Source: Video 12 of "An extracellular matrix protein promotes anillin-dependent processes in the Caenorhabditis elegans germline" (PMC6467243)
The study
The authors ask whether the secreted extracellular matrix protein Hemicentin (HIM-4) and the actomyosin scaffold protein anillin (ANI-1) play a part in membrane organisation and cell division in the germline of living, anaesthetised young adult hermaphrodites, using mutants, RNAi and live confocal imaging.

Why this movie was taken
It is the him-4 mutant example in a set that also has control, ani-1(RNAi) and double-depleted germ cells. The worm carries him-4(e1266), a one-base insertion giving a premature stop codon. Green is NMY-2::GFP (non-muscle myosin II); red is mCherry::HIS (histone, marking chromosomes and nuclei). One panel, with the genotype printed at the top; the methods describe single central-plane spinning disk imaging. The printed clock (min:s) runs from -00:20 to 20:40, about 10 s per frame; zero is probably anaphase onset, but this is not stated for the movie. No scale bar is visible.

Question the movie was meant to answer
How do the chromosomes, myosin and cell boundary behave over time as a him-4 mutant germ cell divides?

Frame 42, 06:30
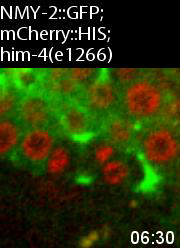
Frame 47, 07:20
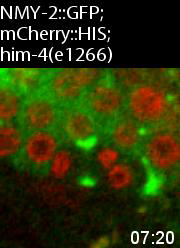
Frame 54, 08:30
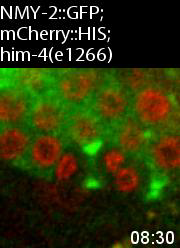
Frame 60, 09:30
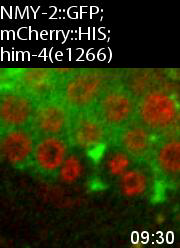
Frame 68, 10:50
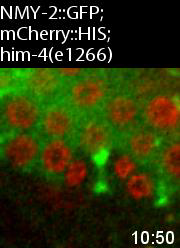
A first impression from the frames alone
Nuclear exit runs ahead of a slowly but continuously closing ring. Seen: one chromosome set is already oval with dim patches at 06:30, when most of the ring's width is still open. Both nuclei have dim interiors well before the NMY-2 sides join (about 12:40) and form an even bar (14:10). The ring keeps closing throughout and never regresses. The summary puts joining in the companion control at about 05:10, near the time a daughter nucleus opens. Inference: chromosome and nuclear timing looks close to normal while the cortex lags, so loss of hemicentin may leave the ring poorly anchored or facing more resistance, rather than delaying the whole cycle. A furrow that finishes after the mitotic-exit window could be more prone to later failure, which would link a slow ring to binucleate cells without any visible regression. It is one cell per genotype, with unmatched cutting angle, depth and anaesthesia.

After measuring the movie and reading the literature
Nuclei reopen before a slow division ring closes
In one dividing worm germ cell lacking hemicentin, the daughter nuclei swell back open five to six minutes before the slow contractile ring closes, but this order also appears in a cell that has hemicentin, and the slow ring with normal chromosome separation is the paper's own result.

The decisive test, nuclear timing in many control and him-4 cells with an envelope or import marker, could not be run. What follows rests on one him-4 cell and one control cell.

A germ cell leaving mitosis must rebuild two nuclei and pinch itself in two. In this him-4(e1266) cell the two fall out of step. The left daughter nucleus has expanded to 1.5 times its anaphase area by 410 s and the right by 440 s, with patchy histone visible from 06:30 to 07:30. At 390 s the myosin ring is still about 79% open. It narrows without backing up, fuses at 760 s and is an even bar by 850 s. Drift, repeated frames and fading do not explain this.

In the control cell the ring fuses at 320 s, as the nuclei open. At the same threshold, nuclei are about 1.2-1.4 times later in the mutant cell and the ring 2.4 times. The cortex is slowed more, but nuclear timing is not quite normal. The double-depleted cell shows the same pattern (nuclei 370-430 s, ring 650 s). The ani-1(RNAi) cell is mixed: one nucleus opens at 400 s, the other only at 770 s, near ring closure at 810 s. That second nucleus counts against a strict separation of clocks.

Two facts lower the interest. First, the order is not confined to mutants. In one Video 10 cell carrying HIM-4::GFP, judged by eye, nuclei are ring-shaped at 05:00-05:30 before any division membrane is seen, and the hemicentin bar is complete some three to four minutes later. Published controls average 482 s to 80% ingression; the control movie is near the fast end of the plotted range, so the pair exaggerates a population difference of about 1.7-fold.

Second, the main claim is the paper's own: delayed ingression in him-4 cells, unchanged chromosome separation in him-4(RNAi), late anillin recruitment, and about 10% of him-4(RNAi) cells retracting late. Figure 5A appears to show this cell. The passages and figures opened lack only a nuclear-opening time set against the ring; Figures 4 and 6 were not opened.

The idea that a furrow finishing after mitotic exit is more likely to fail is untested: this one stays closed to 20:40. Poor anchoring or resistance cannot be separated here from weak anillin recruitment. No paper timing these events in him-4 germ cells was found, but only titles and abstracts were searched. Next: many cells, an import marker and an hour's follow-up, asking whether lag predicts retraction.

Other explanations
1. Ordinary germ-cell order, exaggerated by a quick control. FOR: in V10 (1 cell, HIM-4::GFP, by eye) nuclei are ring-shaped at 05:00-05:30 with no division membrane seen and the HIM-4 bar complete only at about 08:30-09:30; the published control mean of 482 s to 80% is later than nuclear opening in V11 (about 320 s); V11 lies at the fast end of Fig S4A. AGAINST: in the one untagged control cell there is no lag; HIM-4::GFP may not be fully wild type; HIM-4 marks the bar, not the ring. Likelihood about 75% that the order can occur without loss of hemicentin. It explains the order; selective slowing explains the size of the lag; the two are compatible.
2. Slower whole mitotic exit (anaesthesia, temperature, health). FOR: nuclei 1.2-1.4x later; V13 right nucleus at 770 s. AGAINST: ring delayed far more; published chromosome separation unchanged. About 15%.
3. Cutting angle or focal plane. FOR: one plane, unmatched angles, control poorly aligned before about 190 s. AGAINST: tilt would not hold a ring open for six minutes. About 7%.
4. Larger ring. FOR: gap 39 px against 23 px at 200 s. AGAINST: closure slower even at equal pixel size (about 0.08 against 0.19 px/s); no scale bar. A contributor at most.
5. Resistance or poor anchoring rather than anillin loss. Not separable here; the paper finds no added delay in the double depletion, favouring a shared route.

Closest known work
PMC6467243 (opened; source): same slow ring with normal chromosome separation, n=16-20 cells; what is left as new is only the time of nuclear opening relative to the ring, in one cell. Not opened, seen as abstract openings only: PMC3707829 (hemicentin review, role in mitotic cytokinesis); PMC5569077 (myosin activity coupled to nuclear envelope reassembly, where the two are linked); PMC6063732 (ring constriction kinetics in the C. elegans embryo); PMC8339912 (actomyosin regulators in L1 germ cells). These are leads, not tests. No paper timing nuclear opening against ring closure in him-4 germ cells appeared in seven searches.

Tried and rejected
Automatic ring edges in control V11 jumped to neighbouring myosin; discarded and re-measured from 190 s. Peak red was focus-sensitive (V11 right nucleus fell at 180 s without opening), so area was preferred; on peak red the him-4 cell gives <80% at 360 s (left) and 310 s (right) and <65% at 430 and 550 s. An earlier comparison of 1.5x times (410-440 s) with control 1.3x times mixed thresholds and was replaced by the same-threshold ratio. V13 left nucleus starts out of focus, so its area ratio is uncertain. V14 nuclear areas after about 500 s are unreliable as red fades. V9 and V10 were judged by eye. Ring regression was sought in the kymograph and not found. The third nucleus beside the pair opens at about 01:30-02:40, but its own ring is not resolved in this plane.

